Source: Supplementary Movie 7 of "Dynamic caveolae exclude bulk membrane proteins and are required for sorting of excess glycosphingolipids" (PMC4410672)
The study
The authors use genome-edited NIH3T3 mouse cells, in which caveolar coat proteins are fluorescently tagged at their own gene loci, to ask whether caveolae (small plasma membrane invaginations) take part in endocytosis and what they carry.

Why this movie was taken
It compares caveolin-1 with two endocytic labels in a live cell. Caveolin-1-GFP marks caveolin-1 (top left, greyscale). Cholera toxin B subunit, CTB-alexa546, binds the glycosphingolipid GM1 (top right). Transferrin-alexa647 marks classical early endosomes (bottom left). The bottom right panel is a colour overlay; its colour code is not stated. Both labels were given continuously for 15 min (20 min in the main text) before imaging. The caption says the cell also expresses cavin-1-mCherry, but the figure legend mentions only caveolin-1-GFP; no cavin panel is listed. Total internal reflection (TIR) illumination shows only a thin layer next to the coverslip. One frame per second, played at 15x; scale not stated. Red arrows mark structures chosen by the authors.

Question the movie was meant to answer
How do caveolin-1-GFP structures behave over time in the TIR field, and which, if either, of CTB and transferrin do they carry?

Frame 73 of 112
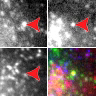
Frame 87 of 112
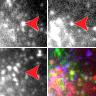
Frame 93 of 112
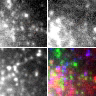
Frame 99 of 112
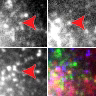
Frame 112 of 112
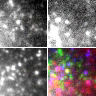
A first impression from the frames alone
CTB compartment stays near the membrane while caveolin-1 is lost from it and regained. Frames: after returning, CTB stays a compact, nearly steady spot. Caveolin-1 matches it only briefly, is at background by about frame 101, and is bright on it again by 111-112. The arrows stay on it throughout the caveolin-1-poor phase. Inference: a carrier bobbing in depth should dim in both markers. Reversible docking of a caveolin-1 vesicle on a CTB endosome, or release and recapture of the coat, fits better. Different TIR penetration depths and saturated CTB display remain alternatives.

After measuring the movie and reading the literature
Caveolin fades more than toxin on one spot
On one returning spot near the cell's base, in one cell, the caveolin-1 signal fades away and comes back while the cholera toxin signal dips less, and the movie cannot tell whether caveolin-1 really left or the microscope simply saw the toxin dye better than the caveolin tag as the spot moved.

The question is whether caveolin-1 can leave a toxin-carrying endosome and rejoin it, or whether the TIR field only makes it look so. The deciding tests (matched penetration depths, swapped dyes, a cavin channel, raw intensities) cannot be run on these files.

Seen. After a gap with no clear spot (f93-97), a CTB spot returns and can be followed to the end. Caveolin-1 is centred on it at f98, at background at f101-104, and bright again at f111-112, within 0.3 px. Random positions and the grey panel support this. It is 1 of 13 CTB tracks, or 1 of the 5 that ever carried strong caveolin-1. The claim that CTB stays nearly steady is wrong: it dips to about 70% and recovers. The two markers co-vary slowly (r = 0.81), but frame-to-frame changes do not, and shifted traces correlate as well. The amplitudes clearly diverge; tight coupling is not shown.

Untested: the cause. I favour a carrier moving or tilting in depth while the CTB channel sees deeper (about 45%). CTB also outlasts or precedes caveolin-1 at the structure's other transitions, and in Movie 3, printed as Fig. 2a, a structure with both coat proteins is red before it is yellow. Several results go against this. Wavelength alone gives an exponent of 1.12 where 3 or more is needed. Motion between exposures explains part of Movie 3. Movie 1 shows no clear channel lead. The reverse pattern, CTB lost and regained at a caveolin-1 spot, occurs in 1 of 18 tracks, so neighbours in a crowded field could produce either; I raise two unresolved objects to about 20%. Reversible docking stays at about 25%, without any vesicle seen to come or go. Coat release is least likely.

Source and literature. The paper uses this movie for caveolin-1 with CTB but without transferrin, appearing and disappearing in the TIR field. Figure 3c seems to end before the late phase, and the passages read do not discuss it. The nearest review opened describes fusion of caveolae with endosomes and their return to the surface; height-dependent colour in two-wavelength TIRF is also known. The original kiss-and-run papers were not opened.

Judgement. A real amplitude divergence on one spot, cause undecided, low to modest interest. If docking were proven, the new part would be its direct view on a CTB compartment at endogenous caveolin-1 level.

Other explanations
(1) Reversible docking or separation of a caveolin-1 vesicle and a CTB endosome, about 25%.
FOR: caveolin-1 reaches background while about 70% of CTB stays; the exponent exceeds matched optics; CTB is present before strong caveolin-1.
AGAINST: no caveolin-1 spot is seen coming or going in f98-112, though an axial approach would be invisible; f107-112 is gradual; CTB dips too; only 1 of 13 CTB tracks cycles. The f56-57 rise (56 to 200) overstates the jump: f51-55 already read 91-122, partly from a neighbouring punctum.

(2) Two unresolved objects, steady CTB under or beside a separate carrier, about 20%.
FOR: an offset plus a co-varying part fits f98-112 as well as a power law (rms 36 each). The field is crowded, and 1 of 18 caveolin-1 tracks loses and regains CTB, at a near-static caveolin-1 spot elsewhere, so the reverse pattern also occurs; moving neighbours could give either.
AGAINST: centres agree to 0.3 px.

(3) Chance overlap or noise, about 5%. Random amplitudes exceed 132 in 1% of positions.

(4) Release and recapture of the coat, about 5%. No cavin channel. A review says the coat is stable and can stay intact after scission and fusion with early endosomes.

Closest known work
Nearest paper opened for the biology: PMC7939723 (passages), a review: caveolae bud, fuse with early endosomes and can return to the surface. It cites Pelkmans and Zerial 2005 (kiss-and-run recycling of caveolae) and Pelkmans et al. 2004; neither original was opened. Same: reversible encounters. Differs: no caveolin-1 versus CTB time course. Left as new, if docking is true: loss and regain on one CTB-positive, endogenously tagged spot.

Nearest for the optics: PMC4595625 (passages): the two-wavelength TIRF ratio reports height. Same: colour ratio changes with depth. Differs: calibrated, dual-tagged protein.

PMC4410672 (source, passages and figures): same movie, no separation reported.

PMC7054752 (passages): short-range fission and fusion; stable coat.

PMC9359993 (abstract only): kiss-and-run of Rab5 vesicles, not caveolae.

Seven searches found no direct match; the originals above were not among the results.

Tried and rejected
- Saturation as whole cause: rejected for f98-105, not for f106-112.
- Arrow overlap: avoided. Repeated frames: none.
- Matched-angle wavelength effect alone: rejected.
- Movie 1: an early test was dominated by static spots; the step test showed no clear separation.
- Movie 5: 5 and 3 events with misaligned panels; discarded.
- Direction test: CTB tracks with caveolin-1 cycling, 1 of 13; caveolin-1 tracks with CTB cycling, 1 of 18. No directional bias, so it does not support depth over overlap.
- CTB without caveolin-1 is common: 132 of 302 CTB spot-frames low, 74 high.

